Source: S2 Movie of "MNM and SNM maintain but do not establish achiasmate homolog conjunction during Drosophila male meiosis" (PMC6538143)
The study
Fly spermatocytes hold homologous chromosomes in pairs (bivalents) without cross-overs, and need the proteins MNM and SNM to do so. The authors change when these proteins are present during spermatocyte maturation and examine chromosome pairing and segregation in meiosis I.

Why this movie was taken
It follows one living spermatocyte of the genotype mnm(l): an mnm null mutant in which a betaTub85D-driven transgene supplies MNM-EGFP only late in maturation. Grey: His2Av-mRFP (chromosomes). Green: MNM-EGFP, seen as a strong dot on the XY chromosomes; the centromere marker Cid-EGFP is also green but too weak to see at these display settings. Small spheres were added by tracking to mark centromeres: pink for X and red for Y (in the caption's order), yellow for autosomes. Filming starts in metaphase I. Single panel; maximum projection of 24-30 spinning-disc planes 0.5 µm apart, 25°C. Printed clock 0:00:00 to 0:11:30, about 10 s per frame. Scale bar 3 µm.

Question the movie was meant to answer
How do the sex chromosomes and autosomes, and the MNM-EGFP dot, behave during meiosis I when MNM is supplied late?

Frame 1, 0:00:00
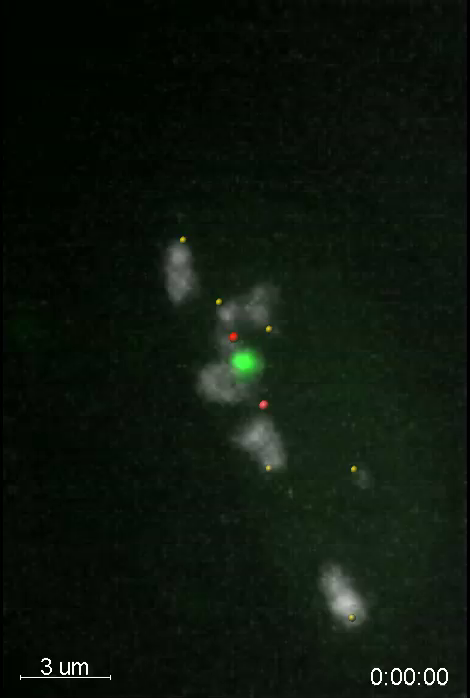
Male flies make no crossovers, so each spermatocyte relies on a protein glue containing MNM and SNM to hold homologs together; on X and Y, other work places it at the rDNA repeats. Sister centromeres act as one unit in meiosis I, so the glue lets a bivalent's two centromeres attach to opposite poles and resist the pull. At anaphase the linkage must be released. This cell lacked MNM early and received MNM-EGFP only late, so the movie asks which pairs late MNM can join, and whether that joint works and then lets go.

The sex chromosomes look conjoined and bi-oriented. One compact MNM-EGFP focus lies between the X and Y centromeres, which sit about 2.4 µm apart on opposite sides of it, as expected if spindle forces pull them apart against the linkage.

The autosomes look largely unpaired. Their six tracked centromeres fit the two homologs of chromosomes 2, 3 and 4, yet the chromatin is dispersed over roughly 14 µm instead of gathered into compact bivalents at the equator. The outermost masses lead with their centromeres, suggesting univalents already drawn poleward. The tiny, faint mass is probably a chromosome 4. Two autosomal centromeres near XY could be neighbours or partners; a single projection cannot tell.

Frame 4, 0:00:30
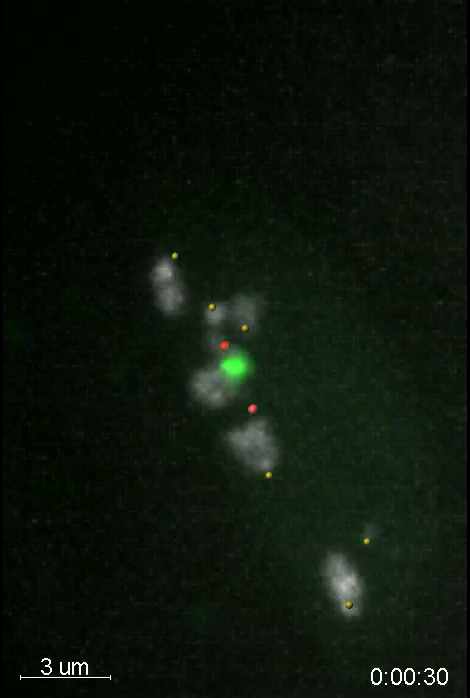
The cell is still in metaphase I, but one autosome is moving freely. The small, faint mass, probably a lone chromosome 4, travels about 2.4 µm in 30 s toward the pole beyond the lowest large univalent, at a fairly steady rate of roughly 5 µm/min. No partner follows it and nothing holds it back, which strengthens the case that it is unpaired. Its centromere leads clearly only by the end, so it may be sliding along the side of a microtubule under a motor such as dynein before attaching end-on; that is a guess.

This is not anaphase. The outermost large univalents move slightly closer together (about 13.7 to 12.9 µm), consistent with univalents shifting near their poles, although spindle tilt could contribute. The X and Y centromeres remain about 2.3 µm apart around an intact MNM-EGFP focus, so the sex-chromosome linkage still holds. The two autosomal centromeres beside XY draw closer, with no sign of tension between them.

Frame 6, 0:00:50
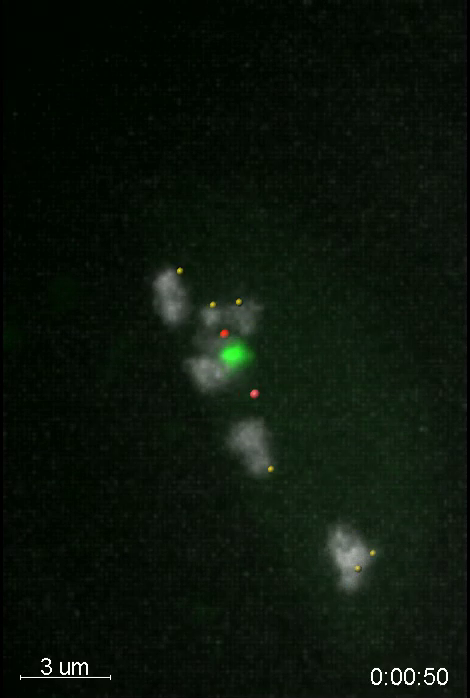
The lone small autosome, probably a chromosome 4, has slowed after its poleward run, moving only about 0.4 µm net in 20 s. Its centromere now lies about 0.7 µm from that of the large univalent, mainly because the large one moved roughly 1.2 µm back toward the equator. The large univalent's centromere no longer marks its outer tip, and chromatin extends beyond it on the poleward side, so its poleward pull has probably slackened or been opposed by an outward push on its arms.

The outermost centromeres are now about 11.5 µm apart, down from 12.9. Tilt could contribute, but the nearby middle univalent barely moves and the X-Y spacing stays near 2.2 µm, favouring individual univalent movements.

The MNM-EGFP focus remains intact, so X and Y still appear linked. Beside them, one autosomal centromere swings about 0.9 µm to face the same pole as its neighbour. Nothing suggests tension between these two, which argues against a bi-oriented bivalent.

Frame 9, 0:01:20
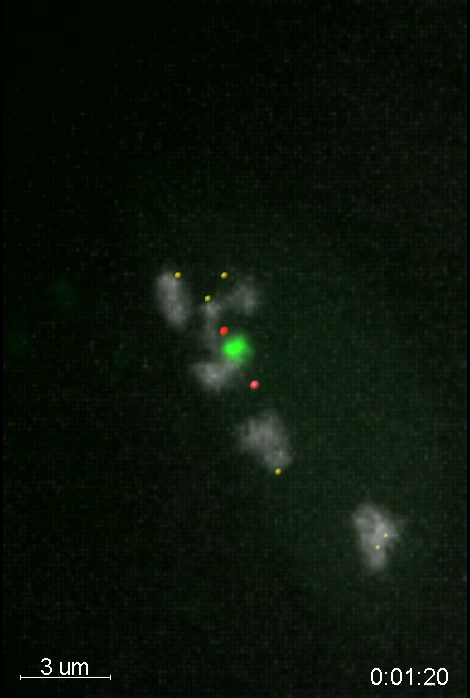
An autosome beside the XY pair is now pulled toward the pole its neighbour faces, still in metaphase I. Its centromere moves about 1.0 µm, fastest in the last 10 s, and its chromatin trails behind. The neighbouring autosomal centromere follows only about 0.25 µm. Both face the same pole, so they look like independent univalents, although a co-oriented linked pair cannot be excluded. Three autosomal centromeres now lie on the Y side and three on the X side. Without homolog identities, this balance could be chance.

At the opposite end, the large univalent and probable chromosome 4 shift together by 0.7-1.0 µm, partly sideways. The outermost centromeres barely converge, 11.5 to 11.2 µm, so swivelling around a pole now seems as plausible as the slackened pull I suggested earlier.

X and Y centromeres remain about 2.0 µm apart around the bright MNM-EGFP focus. Their linkage persists while autosomes move separately.

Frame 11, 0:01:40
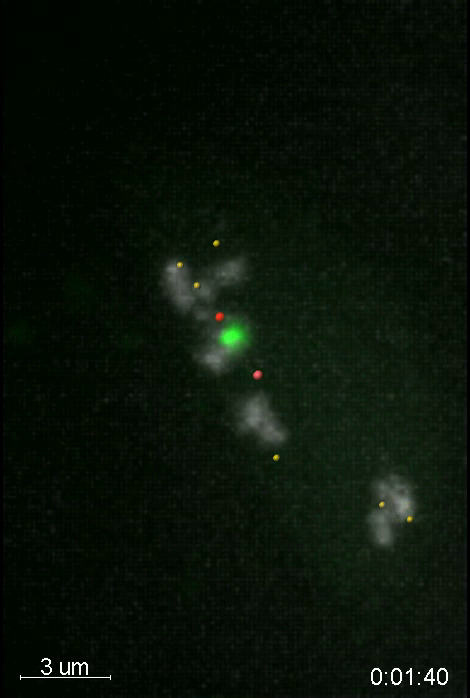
One autosome beside the XY pair continues poleward alone, still in metaphase I. Its centromere advances about 1.1 µm in 20 s; roughly 0.4 µm of this is shared by neighbouring chromosomes as the whole set shifts. Its former neighbour does not keep up: their centromere separation grows from about 0.9 to 1.5 µm, while the laggard drifts toward the large univalent on its other side. This further weakens the idea of a co-oriented linked pair. The leading centromere carries little visible chromatin, so it may be the second chromosome 4, with the trailing mass belonging to its neighbour; that is tentative.

At the opposite end, the two clustered autosomal centromeres separate from about 0.5 to 1.0 µm, as expected for unlinked chromosomes sharing a pole. The middle univalent's centromere now lies ahead of its visible chromatin, probably reflecting poleward pull against its arms.

X and Y centromeres move from about 2.0 to 2.3 µm apart, within their earlier range, around an intact MNM-EGFP focus: the linkage still holds under tension.

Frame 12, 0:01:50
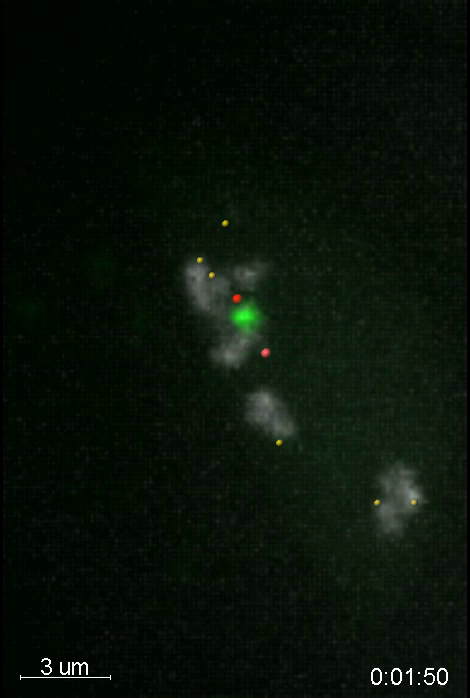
The cell stays in metaphase I, and most of this interval's motion is shared. Seven of the eight tracked centromeres and the MNM-EGFP focus move about 0.5-0.8 µm in broadly the same direction, so the spindle or the whole cell has probably shifted. The outermost centromeres remain about 11.1 µm apart, giving no sign of anaphase.

Within that shift, X, Y and the MNM-EGFP focus travel together by about 0.8 µm. The X and Y centromeres go from about 2.3 to 2.0 µm apart, within their earlier range, and still flank the intact focus. This supports a persisting physical link.

The autosomes keep rearranging slightly. At the X-side end, the two clustered centromeres spread from about 1.0 to 1.2 µm, mainly across the spindle, as separate univalents near one pole could do. The leading centromere on the Y side gains only about 0.3 µm on its former neighbour, so its apparent poleward advance is now mostly the common shift.

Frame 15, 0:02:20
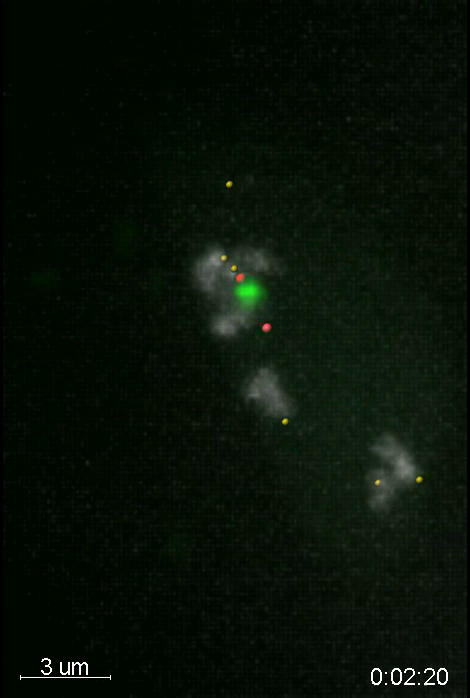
The Y-side autosomes move in opposite directions while the cell remains in metaphase I. X, Y, the MNM-EGFP focus and the X-side chromosomes share a drift of about 0.7-0.8 µm. Relative to it, the leading Y-side centromere gains about 0.5 µm poleward, mostly in the last 10 s. The two centromeres behind it steadily shift 0.8-1.0 µm toward Y and the equator. The gap from the leader to the large univalent's centromere widens from about 1.5 to 2.4 µm, with no sign of a restraining link.

The large chromatin mass mostly follows the common drift, so its centromere has probably swung across it rather than carried it along. A loosened or changing microtubule attachment could do this; motion in depth could contribute.

At the X-side end, the chromatin opens into two joined lobes, with one centromere on the smaller lobe and the other at the outer edge. Since one large univalent and the probable chromosome 4 met here, the lobes may be the two arms of a single metacentric autosome; this projection cannot exclude two larger chromosomes. X and Y remain about 1.9 µm apart around the intact focus, still linked.

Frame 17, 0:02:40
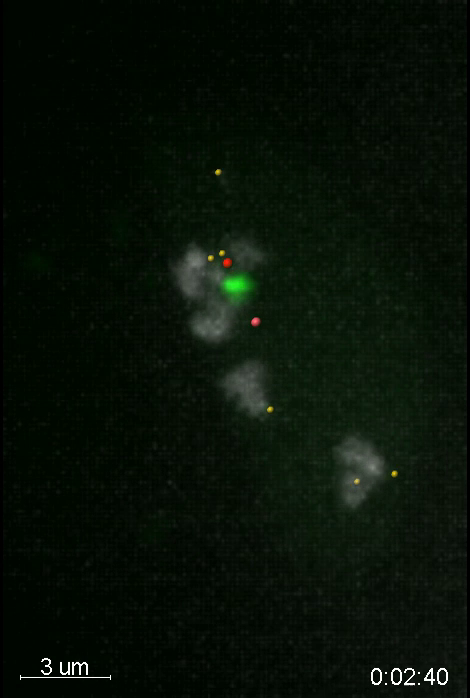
The linked sex chromosomes come under somewhat more stretch while the cell remains in metaphase I. X and Y centromeres separate steadily from about 1.9 to 2.2 µm, within their earlier range. Nearly all the gain is on the Y side: Y's centromere moves away from the MNM-EGFP focus (about 0.5 to 0.8 µm) while X stays about 1.4 µm from it. Y's kinetochore is probably pulled harder poleward while the joint, still a single bright focus, holds. A change in tilt could contribute.

The nearest autosomal centromere moves with Y, undoing part of its recent drift toward the equator, but the other one beside it lags, and the gap from that one to the leading autosome grows from about 2.4 to 2.8 µm. These centromeres still behave individually, as expected for univalents.

At the X-side end, the two univalents swing sideways together by 0.7-0.8 µm, somewhat more than the shared drift. The outermost centromeres stay about 11.6 µm apart, so anaphase has not begun.

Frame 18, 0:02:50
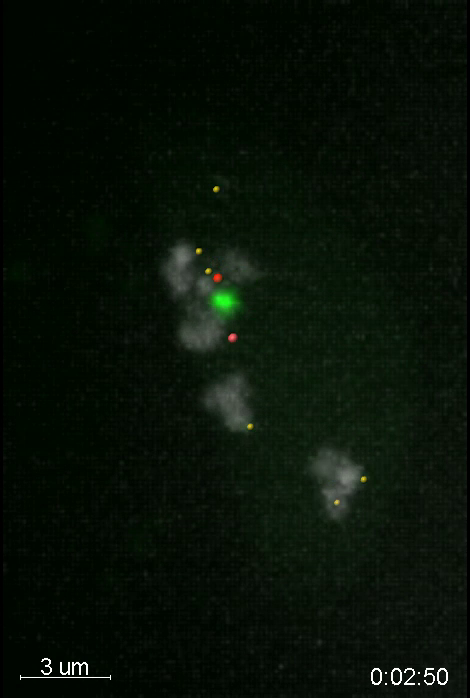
One large Y-side autosome is pulled poleward again while the cell stays in metaphase I. The cell or spindle as a whole drifts by about 0.6-0.9 µm, but this centromere moves against that drift, ending roughly 0.7 µm poleward relative to Y. The neighbouring chromatin advances similarly. Centromere and chromatin moving together suggest a kinetochore fibre that once more carries the chromosome, perhaps after the loosened attachment suggested earlier. Because this centromere and its neighbour had come within about 0.4 µm of each other, the two could have changed places, so the link to that earlier swing is tentative. The gap to the leading autosome shrinks from about 2.8 to 2.1 µm, undoing the previous widening. The other autosomal centromere stays beside Y, and their separation grows from about 0.4 to 0.7 µm, again as expected for unlinked chromosomes.

X and Y share the general drift, and their axis turns slightly. Their spacing changes little, from about 2.2 to 2.1 µm, and the single MNM-EGFP focus persists, so the stretch does not build further and the joint holds.

The two X-side univalents swivel around each other without separating, about 1.2 µm apart. No coordinated poleward separation marks anaphase yet.

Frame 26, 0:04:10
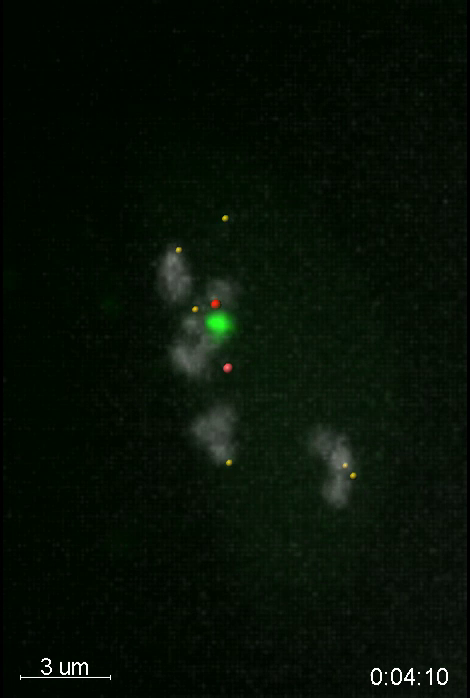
The cell remains in metaphase I, and X and Y stretch against their joint, then relax. Their centromeres part from about 2.0 to 2.4 µm by 3:20 and return to about 2.1 µm by 4:10. This time X moves away from the MNM-EGFP focus, whereas earlier Y did, suggesting that either kinetochore can strain the link. The focus stays single, so the joint holds.

Beside them, two autosomes part steadily. The centromere leading the compact large chromatin mass advances about 1.1 µm poleward relative to Y, while its neighbour stays level with Y. Their gap grows from about 0.7 to 2.1 µm, most simply explained by separate univalents, only one of which is being drawn poleward.

The two X-side end univalents lose poleward ground, their centromeres coming 1.0-1.7 µm closer to the XY pair along the spindle. This is the main reason the outermost centromeres approach, from about 11.2 to 9.5 µm, the opposite of anaphase. Tilt is a poor explanation, because neither the X-Y spacing nor the middle univalent's distance from X shrinks. In mnm mutants, univalents make repeated trips between pole and equator because their attachments lack stabilising tension [PMC5957430]; that probably applies here. The two centromeres close from about 1.3 to 0.4 µm after 3:40, which need not mean reconnection.

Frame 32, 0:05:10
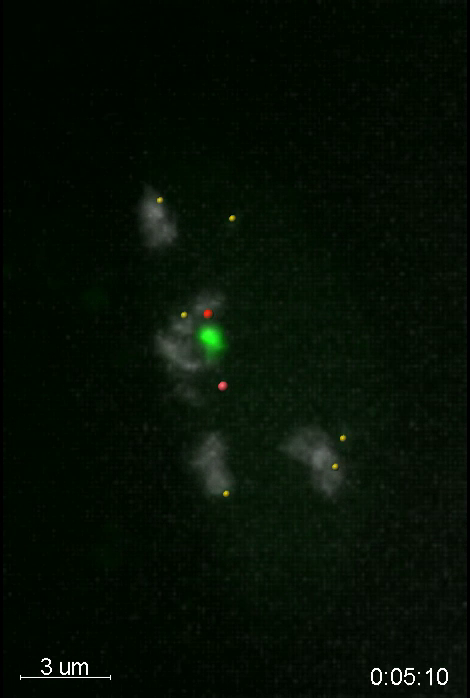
The cell is still in metaphase I, and one large Y-side autosome travels alone toward its pole. Its centromere advances about 1.7 µm in a minute and passes the previously leading autosomal centromere, which barely moves. The compact chromatin follows, so a kinetochore fibre probably carries the whole chromosome. Its former neighbour stays beside Y, as expected for unlinked univalents, not for anaphase.

X and Y are pulled apart from about 2.1 to 2.4 µm by 4:40 and then stay near that spacing. The single MNM-EGFP focus draws out a short taper toward X without losing brightness, which suggests a joint under sustained tension. The stretch only matches the earlier peak, and the link holds.

The middle X-side univalent moves poleward, ending about 0.5 µm farther from X. The two clustered centromeres separate again, from about 0.4 to 1.0 µm, mainly because the probable chromosome 4 swings farther toward the equator. Their brief closeness therefore looks like two unlinked chromosomes passing, not reconnection.

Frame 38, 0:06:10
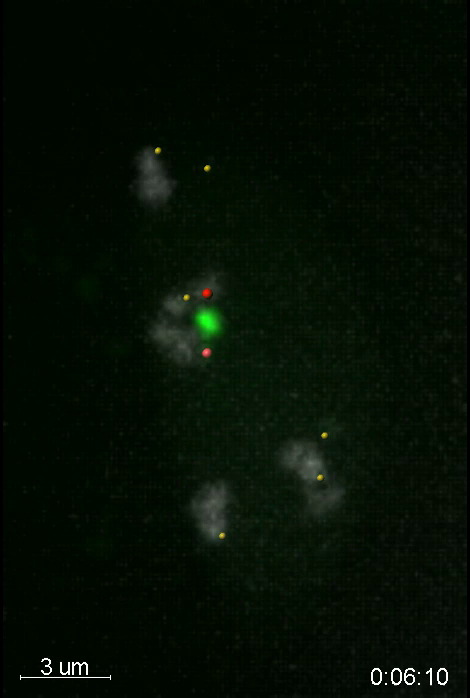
The tracked X centromere jumps back toward the X-Y joint after the greatest spacing yet, while the cell apparently remains in metaphase I. X and Y centromeres reach about 2.7 µm apart by 5:40, then only 1.9 µm ten seconds later, and stay near 2.0 µm. X accounts for almost all of this, its distance to the MNM-EGFP focus falling from about 1.8 to 1.0 µm. The tapered focus hardly changes shape at that moment, and a faint chromatin strand on the X side retracts only in the next ten seconds. X's kinetochore fibre may have slackened or detached, but a tracking correction could explain part or all of the jump. The focus stays single and equally bright, so the joint did not break.

Large autosomes are meanwhile drawn apart. The middle X-side univalent moves about 2 µm farther from XY, centromere first, and the two Y-side leaders about 1 µm. Outermost centromeres spread steadily from about 10.5 to 13.0 µm, still within the initial spacing. With XY joined and one autosome still beside Y, this looks like univalents sliding poleward, although spindle lengthening may contribute.

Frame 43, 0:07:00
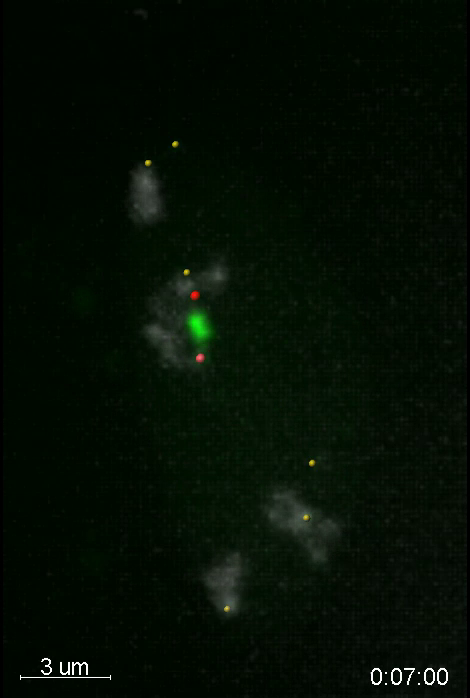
The X-side autosomes are drawn away from XY while the sex chromosomes stay joined. The leading large univalent moves steadily at nearly 3 µm/min, centromere first, from about 6.1 to 8.4 µm from X; its neighbour follows, and the small centromere joins after 6:30. The outermost centromeres now span about 15.5 µm, beyond any earlier value, so spindle elongation or the start of anaphase is now plausible. Simple chromosome sliding remains possible, because the motion is lopsided: on the Y side, one univalent falls slightly back.

X and Y remain 1.8-2.1 µm apart. The single MNM-EGFP focus narrows and lengthens along their axis but does not dim, suggesting a strained link, not a released one. Beside them, the last autosomal centromere moves about 0.9 µm poleward past Y, with no visible partner.

The two X-side lobes now flank a single centromere, so they are probably the arms of one metacentric autosome, while the chromatin-poor centromere nearby is probably chromosome 4.

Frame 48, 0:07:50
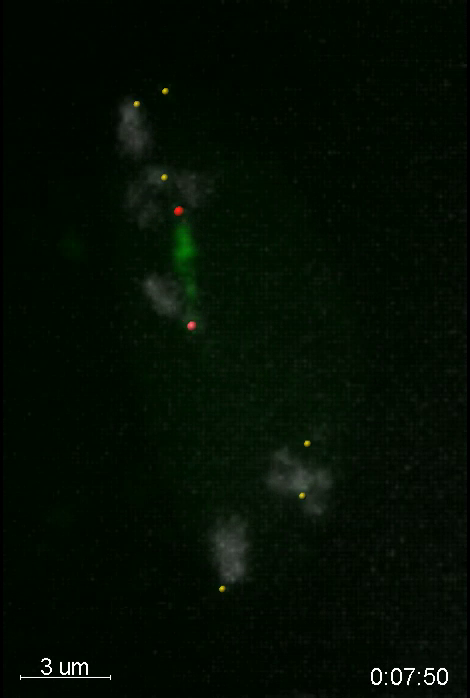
Anaphase I has probably begun for the sex chromosomes, as the joint that held X and Y now gives way. Their centromeres stay about 2.1 µm apart until 7:10, reach 2.5 µm by 7:30, then part quickly to about 3.8 µm, well beyond the earlier peak of 2.7. Y makes nearly all the poleward gain, while X keeps a similar distance from the X-side autosomes.

The MNM-EGFP focus becomes elongated at 7:10, begins to dim by 7:20-7:30 and then stretches into a streak with a thin tail toward X. Its total signal, steady through metaphase, falls by about 40% by 7:50, so MNM is probably being lost as well as spread along drawn-out chromatin. In other spermatocytes this loss requires separase and starts with the autosomes' steady poleward movement, and separase cleaves the partner protein UNO to release homologs [PMC7529252]. The streak still spans the gap, so complete release is not yet shown.

The autosome beside Y moves poleward with it, and their chromatin pulls clear of the X-side mass. The outermost centromeres widen only from 15.5 to 16.6 µm, as expected for univalents already near their poles, with perhaps some spindle elongation.

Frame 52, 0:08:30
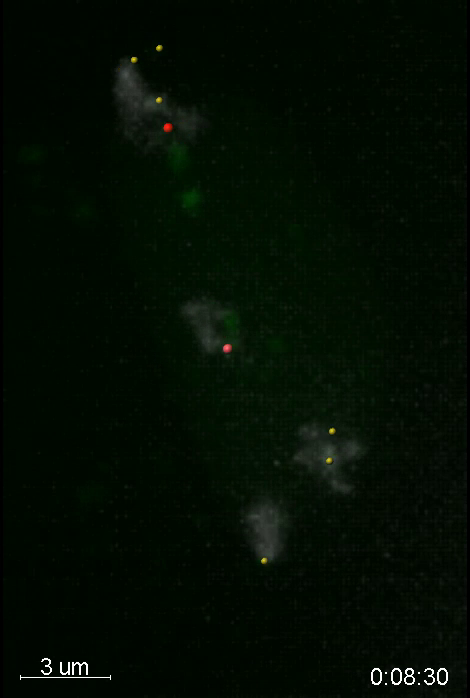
The X-Y joint has let go, and both sex chromosomes are now moving poleward in anaphase I. Their centromeres part steadily from about 3.8 to 7.6 µm, close to 6 µm/min. The MNM-EGFP streak thins between them at 8:00 and by 8:10 is split, with some signal drawn back beside X's chromatin and two patches trailing Y. Each chromosome therefore carries part of the former linker, probably on its rDNA-bearing chromatin. The patches then fade, most completely on X, leaving roughly a sixth of the metaphase signal by 8:30. Loss of MNM is the likely cause: the focus held its brightness for seven minutes before anaphase, so bleaching should contribute little, although dilution could.

Unlike in the previous interval, X also gains on its pole: it closes on the leading large X-side autosome from about 8.7 to 7.1 µm, while Y and the autosome beside it catch up with the Y-side leaders. The outermost centromeres spread only from 16.6 to 17.3 µm, so shortening kinetochore fibres probably do most of the work. The autosomes stand three to each side, but since they behaved as univalents, that does not show that homologs separated correctly.

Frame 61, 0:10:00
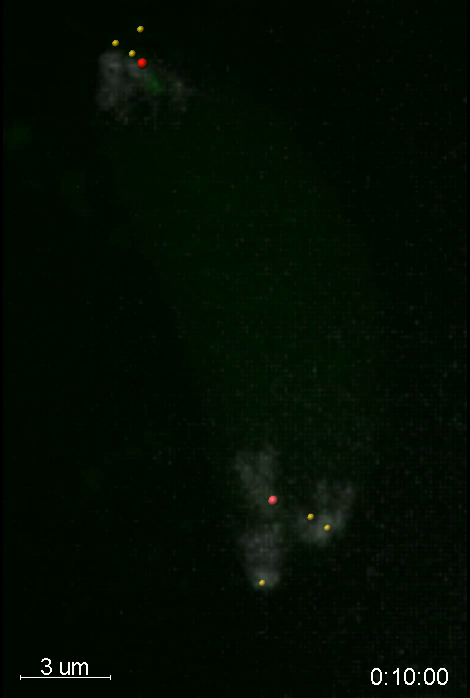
The sex chromosomes complete most of their segregation in anaphase I, reaching opposite chromosome groups. The X and Y centromeres part from about 7.6 to 15.2 µm, fastest from 8:40 to 9:30 (roughly 6-7 µm/min), then slow as they near the others. X does most of the catching up, closing on the leading X-side autosome from about 7.2 to 2.8 µm, its arm trailing behind its centromere. The outermost centromeres spread only from 17.4 to 18.9 µm, so kinetochore-fibre shortening probably still dominates, with modest spindle elongation.

The farther MNM-EGFP patch behind Y is drawn in by 9:00, probably as stretched chromatin recoils. Weak signal remains beside Y but becomes undetectable on X by 9:20, so the linkage released without complete loss of MNM from Y.

The X-side metacentric's arms now trail as a V, supporting the single-autosome reading. No chromosome visibly lags between the groups. Each has three autosomal centromeres and one sex chromosome, but homolog partners remain unidentified. With MNM supplied late, X and Y had a working, releasable link, with no sign of one between autosomes.

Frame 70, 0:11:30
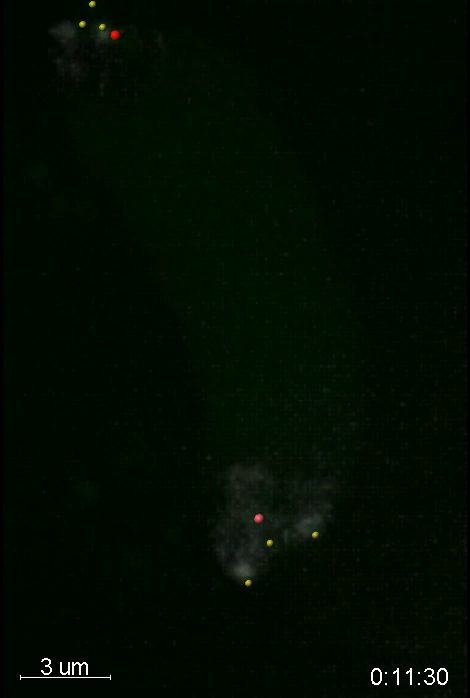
The chromosomes have finished most of their poleward travel and now gather into two groups in late anaphase I, perhaps early telophase. X closes on the leading X-side autosome from about 2.7 to 2.2 µm, and the gap between their chromatin closes by 10:40. X and Y part from about 15.1 to 16.1 µm by 10:30, then only to 16.7. The outermost centromeres spread from about 18.7 to 19.8 µm, so slow spindle elongation probably now accounts for much of the remaining separation.

On Y, the residual MNM-EGFP fades gradually; a trace beside the centromere lasts to about 11:10-11:20 and is barely above background by 11:30. MNM is therefore probably removed well after the link has opened, although depth may contribute, since Y-side histone signal dims too.

The probable chromosome 4 shifts about 1 µm away from the metacentric's centromere between 10:30 and 10:40, again independently, unless tracking jumped. The final distribution is one sex chromosome and three autosomal centromeres per group: X and Y disjoined, but autosomal partners remain unidentified, so this balance could be chance.

